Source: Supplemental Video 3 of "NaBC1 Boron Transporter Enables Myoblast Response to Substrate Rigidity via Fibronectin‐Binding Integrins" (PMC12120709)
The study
The authors grow mouse C2C12 myoblasts on polyacrylamide hydrogels of three stiffnesses (soft 0.5 kPa, medium 9 kPa, rigid 35 kPa) coated with an extracellular matrix protein, with or without soluble boron (0.59 or 1.47 mM borax), and test whether NaBC1 takes part in how cells sense stiffness.

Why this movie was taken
It is one of nine live movies used to measure actin flow at the cell edge with kymographs. Cells were transfected with LifeAct-GFP, which labels filamentous actin (shown in grey), and left to adhere for 24 h. Single panel, confocal, 40x oil objective, one frame every 2 s for about 4 min; the printed clock runs from 00m00s to 03m58s. Scale bar 20 µm. The caption does not state the condition; it is probably a fibronectin-coated soft gel, perhaps with 1.47 mM boron, but stiffness, coating and boron dose are unsure.

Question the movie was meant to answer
How is actin arranged in this cell, and does it move over time, where and how fast?

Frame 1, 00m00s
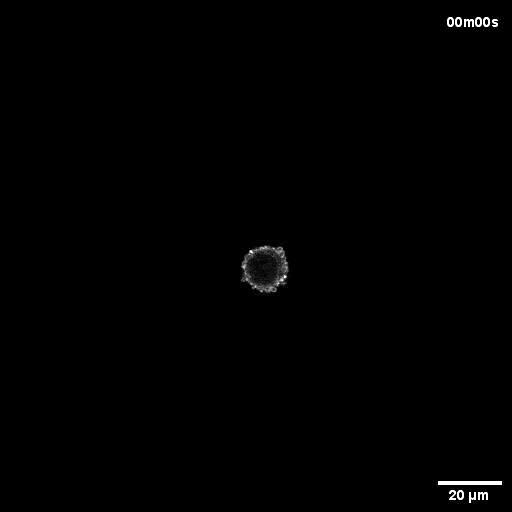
This C2C12 myoblast is round after 24 h on its gel, holding nearly all its filamentous actin in a cortex under the membrane. LifeAct-GFP marks a closed shell about 13–14 µm across around a dim interior, with no stress fibres and no flat lamellipodium in this optical section. Spread myoblasts normally grip the matrix through integrins. Actin polymerises at their edge, myosin II draws it rearward, and adhesions act as a clutch that slows this flow and passes force to the substrate. On a very soft gel the clutch loads weakly and cells often stay round, so this shape fits the suspected soft condition. It doesn't prove it: C2C12 cells also round up to divide (PMC9265304), and a dying cell can round and bleb too. The study asks whether NaBC1 and boron alter that coupling, with actin flow at the edge as the readout.

The cortex is knobbly, studded with bright spots and small actin-rimmed rings 1–2 µm wide that bulge outward. These are probably blebs, where cortical pressure has pushed out membrane and actin has reassembled beneath it; short microvilli or ruffles cut across by the section could explain some of the spots. One still frame can't show movement. Blebs should swell within seconds to tens of seconds and retract more slowly, over a minute or two in many cells (PMC4632591), whereas a static, folded surface would keep its pattern.

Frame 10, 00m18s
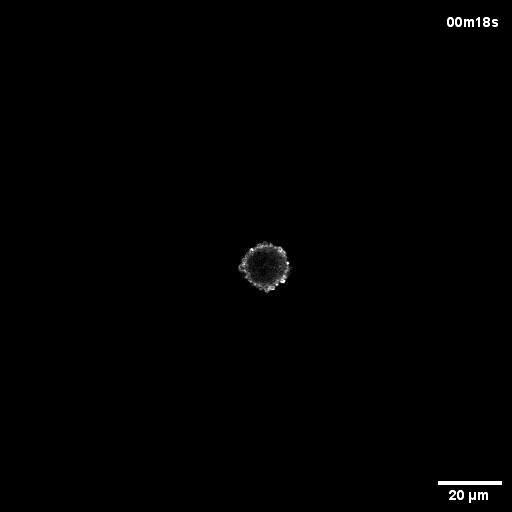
The cortex is remodelling locally within seconds while the cell body stays round and in place, which favours blebs over a static folded surface. On the left flank, a new actin-rimmed ring about 2 µm wide appears by about 12 s and still stands out about 1 µm at 18 s. Over the same interval the open ring at the upper right shrinks to a compact bright knob, the small bump at the lower left disappears, and the ring at the bottom condenses into a dense cluster.

This fits a cycle in which pressure pushes membrane off the cortex, actin reassembles beneath it, and myosin II, not labelled here, probably pulls it back in. LifeAct would miss a bleb's first, actin-poor phase, so rings may appear late, and some could simply drift through the optical section. The bright spot at the upper left persists, so not all the cortex turns over this fast. Motion is local and in-and-out, with no coherent rearward flow visible.

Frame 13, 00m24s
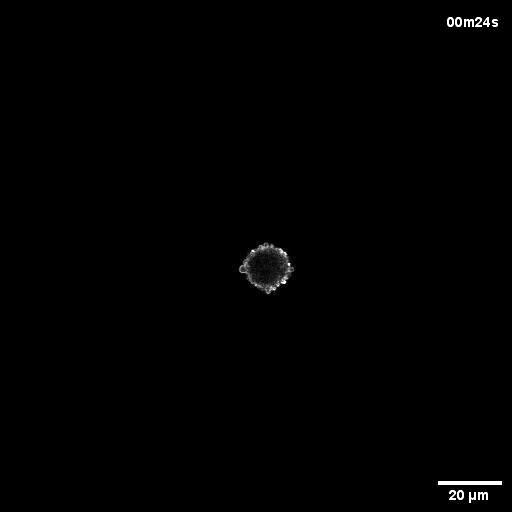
The cell pushes out a new bleb on its right flank, where only a trace of haze stood outside the cortex at 18 s. The haze grows by 20 s, becomes a faint actin-rimmed ring at 22 s, and at 24 s the ring is about 1.5 µm wide with a clearer rim. Its edge moves out about 0.4 µm between 18 and 22 s, roughly 0.1 µm/s. That speed alone doesn't exclude actin-driven protrusion. A bulge that precedes its own rim is better evidence for freshly detached membrane with actin assembling beneath it, although a bleb moving into the section could look similar.

The left bleb is older and has not retracted. Its rim is now an even, closed circle about 2.5 µm across, joined to the body by a narrower base, so it has probably rebuilt much of its cortex. At the bottom, the cluster flattens by 22 s and a small ring protrudes there at 24 s, while small rings also stand along the top. Neighbouring sites are thus at different stages, which points to local control of membrane–cortex attachment within a shared cell pressure.

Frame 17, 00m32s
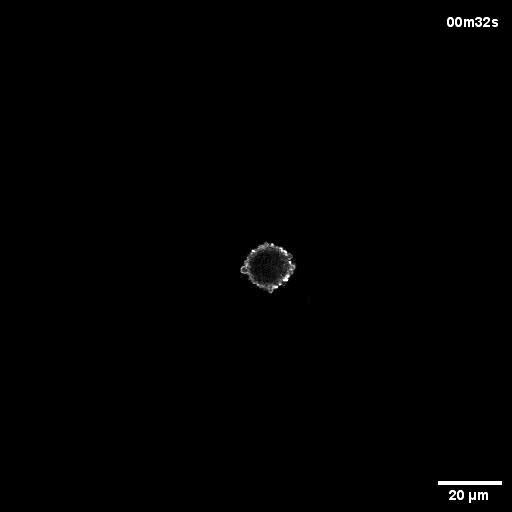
The cell starts another bleb on its upper right flank, while older blebs nearby outlive it or collapse. A faint haze outside the shell at about 28 s becomes an actin-rimmed ring roughly 1.5 µm wide by 32 s. This dim-to-clear sequence again suggests membrane detaching first and actin assembling beneath it. At the top, the open rings last until 30 s, then crumple into an irregular patch by 32 s, as expected if the rebuilt cortex contracts. The left, right and bottom blebs remain, so the left one has lasted about 20 s; reassembling actin doesn't bring immediate retraction.

The remaining blebs also shift in a consistent direction: left one down, bottom one rightward, right one up, each by roughly 0.5–1 µm, mostly between 28 and 30 s. The cell has probably rotated a few degrees, as a weakly anchored cell could, though gel or stage movement may contribute. Such whole-cell motion could mimic actin flow in a kymograph.

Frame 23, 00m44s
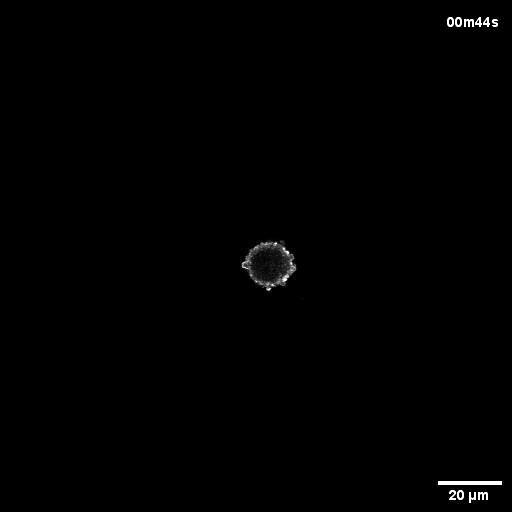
The cell compacts its older blebs at different rates while opening new ones. The bottom bleb, an open ring until about 36 s, condenses into a compact bright knob by 44 s, as expected if its actin cage contracts and closes its lumen. The knob still sits about as far out as the ring did, so it hasn't been reabsorbed. The left bleb, now over 30 s old, loses its round outline and becomes angular, probably because cortical tension is replacing pressure as the main influence on its shape. The crumpled patch at the top is drawn into the shell by 38 s. Meanwhile, a small ring forms at the lower right around 38–40 s, and a faint haze outside the upper right at 42–44 s may be another bleb starting.

The cell also turns gradually back, left side up, top rightward, right side down and bottom leftward, by about 7°. Opposite movement on opposite flanks rules out stage drift alone, and the reversal suggests rocking on a loose attachment. Directed cortical flow is not evident.

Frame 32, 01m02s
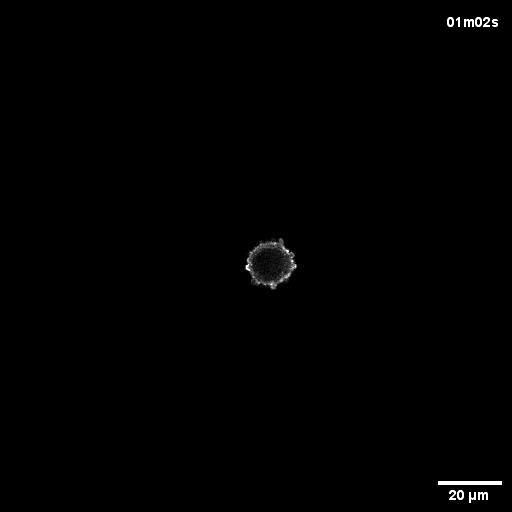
The cell pulls back its oldest bleb while its cortex yields elsewhere, so the blebbing moves around without favouring one side. The left bleb, present since about 12 s, gradually shrinks from an angular, open outline to a bright, nearly solid knob by 62 s, giving it a life of at least 50 s. The right bleb, first seen at about 20 s, condenses without drawing back far, and the small lower-right ring fades into the shell. Actin compacting as the left bulge shrinks fits myosin-driven contraction of the rebuilt cortex. The bottom knob instead lengthens again from about 60 s.

The haze at the upper right did become a protrusion. Its edge already stands about 2 µm out by 46–48 s, a rise of roughly 1 µm in under 10 s, like the earlier blebs. Only its actin is slow: a distinct outline appears at about 54 s. Finger-like at 62 s, it may be a constricted bleb or one tilting into the section. A faint bulge now starts at the lower left.

From about 52 s the surviving blebs swing back again, left down, bottom rightward, right up, so the cell is still rocking by about 5°.

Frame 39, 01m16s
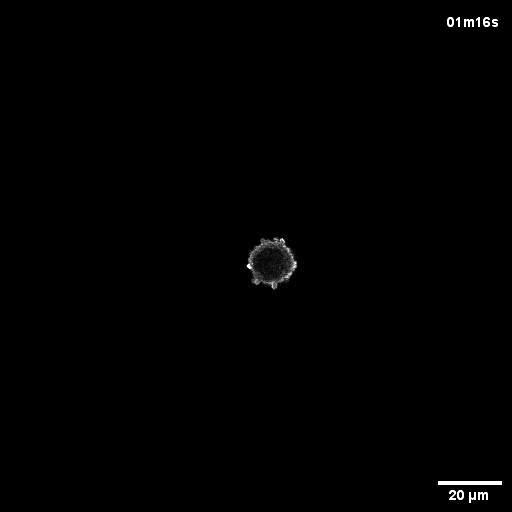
The cell keeps blebbing while its body stays round, and the newest activity is along the top and at the lower left. The faint lower-left bulge grows into an actin-rimmed bleb about 2.5 µm wide by 68 s, then brightens, consistent with actin assembling under detached membrane. The shell behind it looks dim and blurred, perhaps because the old cortex is being dismantled there, or because the bleb's base slopes through the section. The upper-right finger rounds into a bright-rimmed ring by about 68 s, favouring a bleb over a filopodium. Two smaller bulges rise beside it along the top, while the small ring on the upper right flank sinks into the shell by 68 s.

Compaction hasn't meant full retraction. The left knob persists, more than 60 s after it appeared, and the bottom knob is a narrow-necked stalk again, with a dim centre by about 72 s. Cytoplasm may be refilling it, or a different level of it may lie in the optical section. Rocking is slight now, and I see no sustained cortical flow.

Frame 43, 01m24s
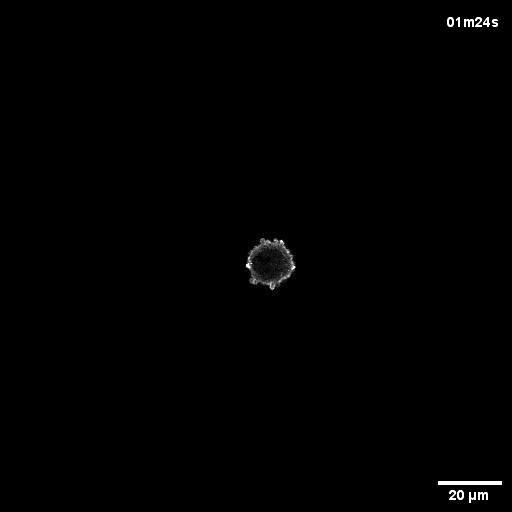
The cell mostly holds its existing blebs and tidies the cortex between them, with no large new protrusion and no sign of spreading. At the bottom, the stalk-like bleb keeps an actin rim around a dim centre, so its re-opening has lasted more than 10 s. That is longer than a brief flicker, though the section may still be cutting it at a different level from before. The faint bulge at the top left sharpens into a small ring by 84 s, as expected if actin builds up under its membrane. At the lower left, the bleb shows small compartments, and the diffuse actin behind it has given way to a thinner shell. This suggests that the cortex is re-forming, but a slight tilt could also explain it.

On the lower right, the clustered actin thins into a smoother contour. Between 82 and 84 s the cell also shifts slightly left and down and turns by about 2°, right side down and bottom leftward, so these displacements aren't cortical flow.

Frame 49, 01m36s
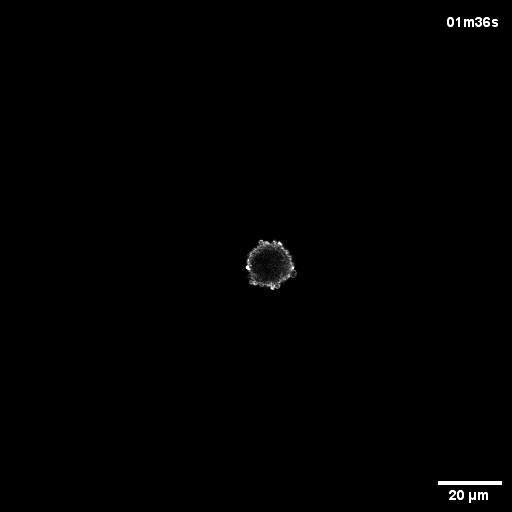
The cell opens two new blebs beside older ones. At the bottom, a small dim ring emerges beside the stalk from about 86 s, while the stalk still has an open centre; the stalk then condenses into a bright knob again. Just below the bright right knob, a faint bulge appears outside the shell at about 92 s and becomes a still dim actin ring, roughly 2 µm wide, by 94–96 s. Its edge advances about 1 µm in 4 s, near 0.25 µm/s. It is already bulging while its rim is barely labelled, so actin is probably still assembling under freshly detached membrane.

In a published model, a contracting bleb can change cell pressure enough to start a second one (PMC4632591). Here the small bottom ring came before its neighbour condensed, so that contraction can't have triggered it; strained membrane–cortex links at a bleb's base, or coincidence, remain possible. The lower-left bleb flattens into a row of bright clumps and small rings, consistent with its cortex contracting. The left knob has now lasted over 80 s. The cell settles slightly downward and leftward with a small turn, and I still see no sustained cortical flow.

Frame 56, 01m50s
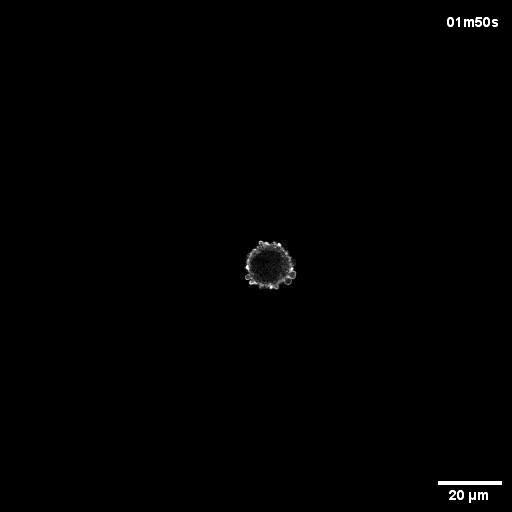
The cell opens two more blebs low on its opposite flanks while the right one finishes rebuilding its cortex. The dim ring below the right knob gains a bright, even rim by about 104 s at nearly constant width (about 2 µm), so actin assembled after most of the expansion was over. Just beneath it, a faint haze from about 102 s pushes out about 1 µm over some 8–10 s and becomes a clear ring roughly 2 µm wide by 108–110 s. On the lower left, haze from about 100–102 s sharpens into a slightly smaller ring by 108 s. An actin layer still crosses the bases of the right-hand blebs, favouring membrane peeling off an intact cortex over a large cortical rupture.

The new lower-right bleb opened beside one that was still round and full, so a neighbour's contraction isn't needed to trigger blebbing; weakened attachment spreading sideways is another possibility. The left knob, almost 100 s old, is now smaller and sinking into the shell. Rotation is slight, and sustained cortical flow is still not evident.

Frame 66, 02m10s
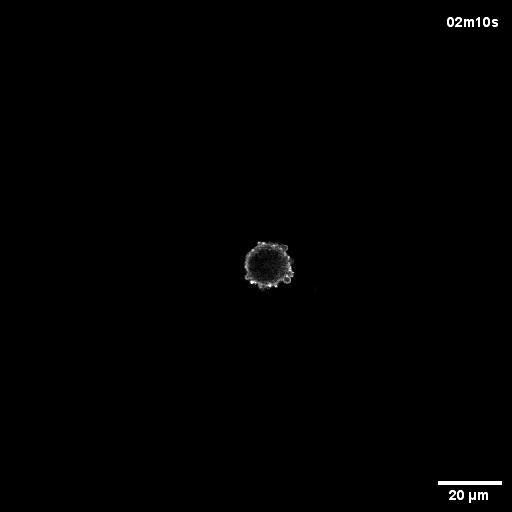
The cell is contracting a bleb from the last round while new ones open, so its cortex keeps cycling without spreading. The right bleb, first seen at about 92 s, stays a clear ring until about 122 s, then shrinks and crumples into a small, angular clump by 130 s. It therefore holds its shape for about 30 s and deforms over several seconds, as expected if a rebuilt cortex contracts, probably through myosin II. Its outer edge has drawn back only about 0.2 µm so far, so this is compaction more than retraction. Its lower-right neighbour is still round with a brighter rim, so the two are contracting on separate schedules. The lower-left bleb stretches and then shrinks toward the shell, and the long-lived left knob sinks into the shell just above it.

At the upper right, a faint bulge at about 118–120 s is a dim ring nearly 2 µm wide by 122 s. Another on the right flank, faint from about 112 s, never gains a bright rim; it may lie partly outside the section or have gathered little actin. A low, dim bulge also persists at the bottom. Sustained cortical flow is still not evident.

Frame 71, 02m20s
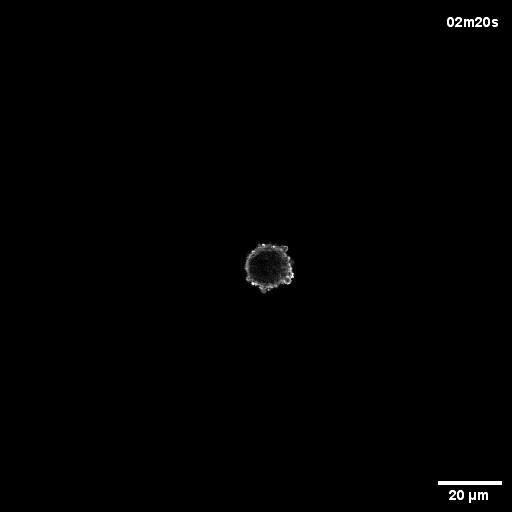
The cell keeps up its bleb cycle, tightening the older blebs on its right side while a dim one grows at the bottom. There, a low bulge already present at 130 s pushes out roughly another 0.4 µm, mostly by 134 s, and then holds. It looks dim and filled rather than ringed, so it may hold mostly cytoplasm with little cortical actin yet, or the section may be grazing its cap. It advances more slowly than the neighbouring blebs did, at about 0.1 µm/s or less.

The upper-right bleb loses its round outline and becomes angular by about 138 s, about 20 s after it first appeared, so blebs here mature at quite different rates. The lower-right bleb, over 30 s old, keeps a dim centre but gains a thicker, clumped rim and sits closer to the shell. The collapsed bleb above it condenses into bright knobs. Both fit contraction of rebuilt cortex, probably by myosin II. The whole cell drifts down by about 0.4 µm, which isn't cortical flow.

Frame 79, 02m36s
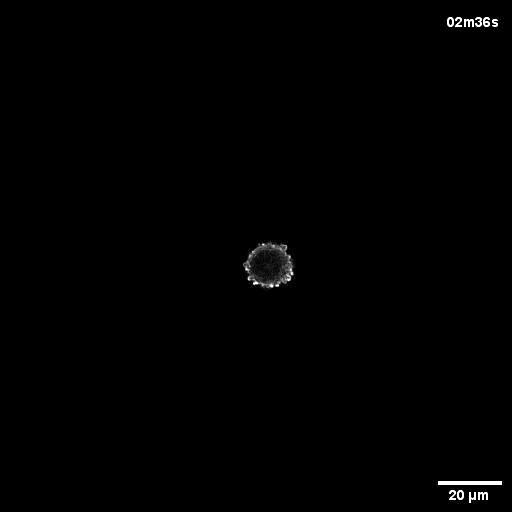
The cell opens a bleb on its left flank and crumples an older one at the lower right, still round. On the left, where the shell was smooth at 140 s, actin first gathers into spots by 144–146 s. A bulge follows from about 148 s and becomes a ring roughly 2 µm wide by 154–156 s. The lower-right bleb brightens until about 148 s, then crumples into dense clumps, after some 40 s as a ring, while its edge draws back slowly. That fits contraction of rebuilt cortex, probably by myosin II. The upper-right bleb persists, so retraction remains locally timed.

Two dim bulges come and go. The bottom one shrinks from about 146 s and has largely gone by 154 s, leaving small rings in the shell and bright actin knobs beside its site. On the right flank, a faint, rimless bulge stands out at 144–150 s. Both fade sharply at 152 s, on separate flanks within one 2 s step, so a slight change of section is likelier than two coincident retractions. The cell also turns slightly (bottom rightward, right side up). Sustained cortical flow is still not evident.

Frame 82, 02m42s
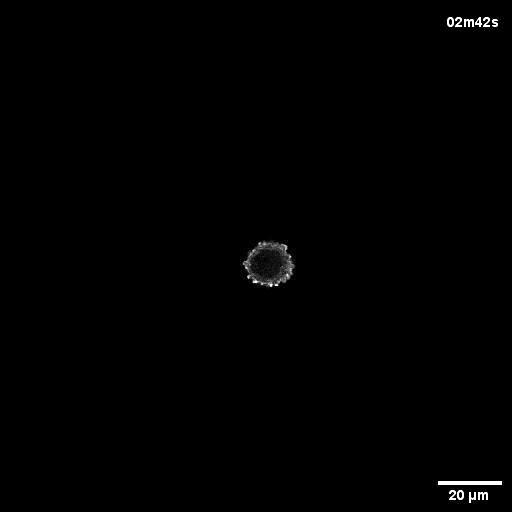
The cell mostly settles existing blebs over these 6 s, with no large new protrusion or spreading. The left-flank bleb, a ring at 156 s, becomes smaller and more filled by 162 s, so it may be starting to contract within about 15 s of appearing. The upper-right bleb, over 40 s old, keeps a bright outer edge but looks broader and flatter, and its edge has begun drawing back toward the shell. At the lower right, the dense clumps dim and smooth out, consistent with actin disassembling once a bleb has been pulled in.

The shell also becomes broader and more diffuse along the top, mainly in the last 2 s, while the right side was already broad. Because the cell drifts up by under 0.5 µm and turns slightly at the same time, a tilt or focus change is likelier than new cortex assembly, and could explain part of the dimming. At the top left, one actin spot brightens as its neighbour fades; neither clearly moves, so this isn't cortical flow.

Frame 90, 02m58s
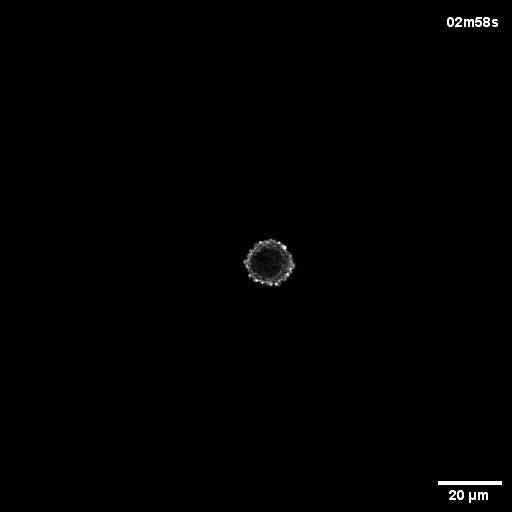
The cell retracts most of its remaining blebs faster than it opens new ones, leaving a rounder, smoother outline. The upper-right bleb, flattened but still open at 162 s, loses its lumen between about 164 and 170 s and becomes a bright knob. Its outer edge draws back steadily, about 0.8 µm from 162 to 178 s, near 0.05 µm/s, until the knob lies in the shell. This slow, even return, several times slower than bleb expansion here, fits gradual contraction of a rebuilt cortex, probably by myosin II, with no sudden collapse. The left bleb stays small and low, while the lower-right clumps resolve into separate bright spots along the shell.

Blebbing hasn't stopped: a small ring stands out on the right flank by about 170 s and is less prominent by 178 s, and a low bump rises at the top.

The shell stays broad and diffuse along the top and right until about 170–176 s, then thins again by 178 s. A reversal this quick favours a tilt or change of section over gradual cortical thickening. The cell drifts up slightly; sustained cortical flow is still not evident.

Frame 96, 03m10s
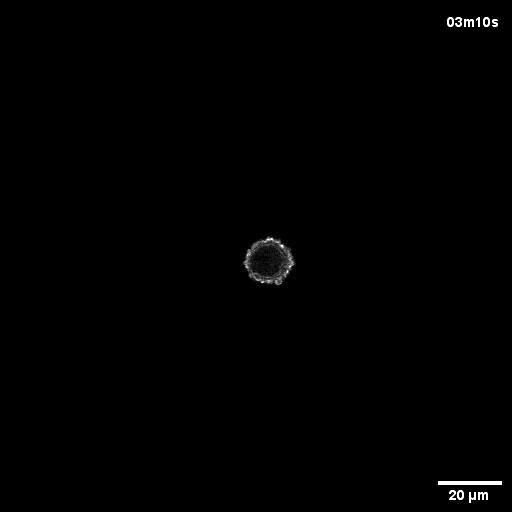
The cell opens one new bleb at the bottom while its other flanks stay fairly quiet, so the recent lull hasn't ended the bleb cycle. Beside a bright actin spot, a small ring emerges by about 180 s and by 190 s is nearly 2 µm wide, with a clear rim and a dim centre. Bright actin at the site before it opened may be the remnant of an earlier bleb, so the cortex could be yielding again where it was recently rebuilt. The upper-right knob stays about as bright until 188 s and dips only at 190 s, so actin left from that bleb outlasts its retraction by at least 10 s.

By 190 s part of the shell resolves into a knobbly outer layer and a thin, smoother inner line, about 1–2 µm apart. The inner line could be cortex crossing the bleb bases. However, it sharpens mostly within the last 2 s, as the cell shifts up by about 0.3 µm and turns by about 3°, so a changed section is likelier than rapid cortical reorganisation. Sustained cortical flow is still not evident.

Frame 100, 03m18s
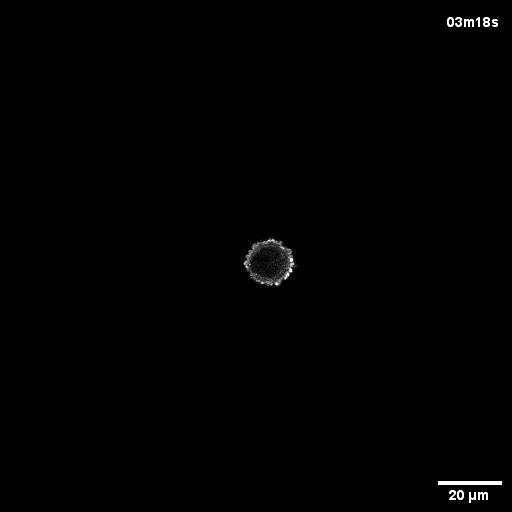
The cell compacts its newest bleb at the bottom and gathers actin into bright knots along the right flank, still without spreading. The bottom bleb keeps a dim centre until about 194–196 s, then is a compact bright knob at 198 s, after more than 10 s as a ring. Its outer edge draws back only gradually, by about 0.5 µm from 190 to 198 s, as expected for contraction of a rebuilt cortex, probably by myosin II. The sudden loss of its lumen may be partly a change of section, because other sites change in the same few seconds.

From the right flank down to the lower right, a row of actin spots brightens mainly between 194 and 198 s. Small blebs contracting together could do this, but a slight tilt could also bring denser cortex into the section. The bright upper-right spot dims sharply at 196 s, while a small bulge stands out just below it from then, possibly a new bleb.

The sharp inner line blurs within seconds of 190 s, which further supports a change in section. Sustained cortical flow is still not evident.

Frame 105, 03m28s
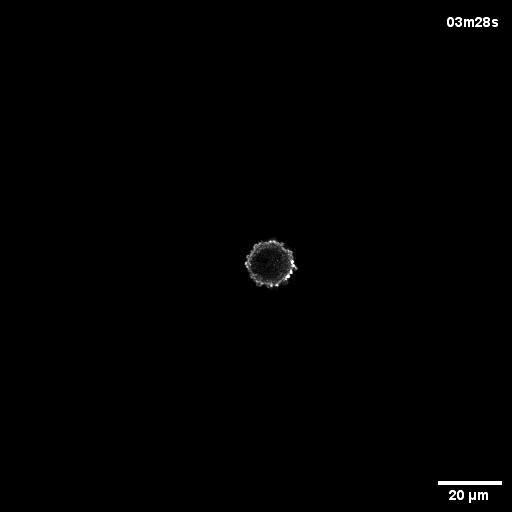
The cell keeps actin concentrated in dense knots along its lower right flank and pushes out small protrusions at several sites, still without spreading. The row of knots that brightened by 198 s persists for the whole 10 s, and some of them partly merge. That favours lasting local actin accumulation, perhaps from contracted blebs, over a momentary tilt.

On the right flank, a faint haze outside the shell from about 200 s sharpens by 208 s into a thin spike reaching about 1.5 µm outward. It has no open ring, so it could be the actin-rich edge of a bleb lying mostly outside the section, or a short filopodium. At the lower left of the base, a small ring emerges from about 204 s, probably a new bleb, and a very dim bulge appears beside the knots at 208 s. A low, faint bulge at the top is clearest at 204–206 s and largely gone by 208 s.

The whole cell shifts slightly down and right; sustained cortical flow is still not evident.

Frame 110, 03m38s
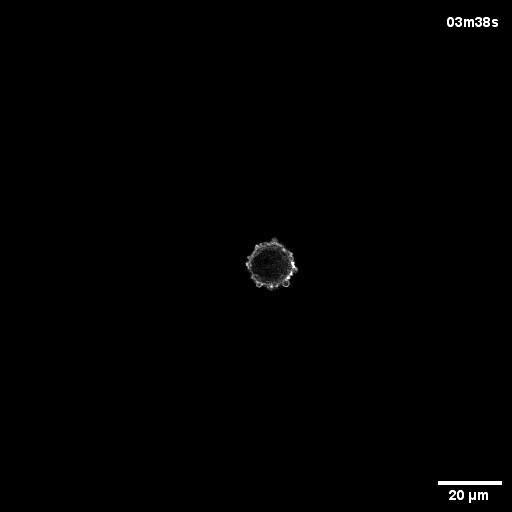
The cell inflates a new bleb beside the actin knots on its lower right flank. The very dim bulge seen there at 208 s becomes a faint ring by about 212 s, and by 218 s it is a round bleb roughly 2 µm wide with a distinct, even actin rim around a dim centre. The bulge was there before its rim was clear, which again fits actin assembling under freshly detached membrane. The adjacent knots stay, somewhat dimmer, so this cortex yields right beside dense actin. The lower-left ring also gains a clearer rim, supporting its reading as a bleb.

The right-flank spike becomes shorter and blunter by 218 s, making a bleb edge likelier than a filopodium. The top bulge returns by 212–214 s, weakens at 216 s and stands out again at 218 s. It is therefore probably a persistent bleb slipping in and out of the section, and its earlier fading need not have been retraction. Sustained cortical flow is still not evident.

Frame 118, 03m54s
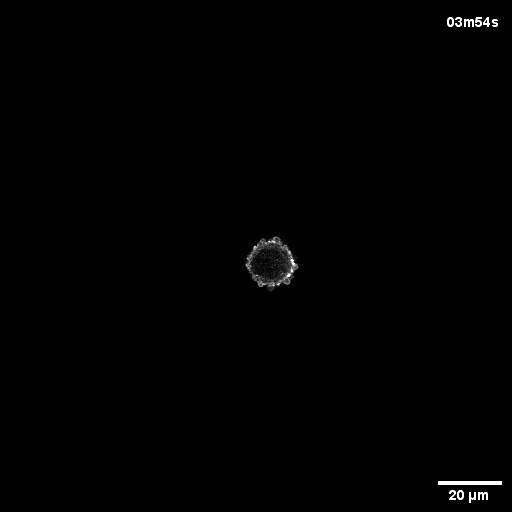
The cell shows clearer blebs along its top and right flank, mostly within the 4 s after 228 s, while its body stays round. On the right flank, the spike broadens but keeps a pointed outline until about 228 s, then is a round, dim-centred ring nearly 2 µm wide by 232 s, making it a bleb rather than a filopodium. At the top, the bulge forms a small cap at 222–224 s and flattens at 226 s, and a clear ring stands there by 232 s. At the bottom, a small ring stands out at the same 222–224 s and drops from view at 226 s, before a dim bulge appears beside it by 230 s. Top and bottom sharpening and fading together suggests a shifting section more than two coincident blebs. Smaller rings also rise at the upper left after 228 s; a brief rise in shared pressure could open several sites, but the section remains an alternative.

The lower-right bleb stays a ring throughout, with its edge drawing in by only about 0.1–0.2 µm, and the lower-left bleb persists.

The cell turns by about 5° (left down, bottom rightward, right up). The top ring lies slightly rightward, against this turn, so it may be a neighbouring bleb. Sustained cortical flow is still not evident.

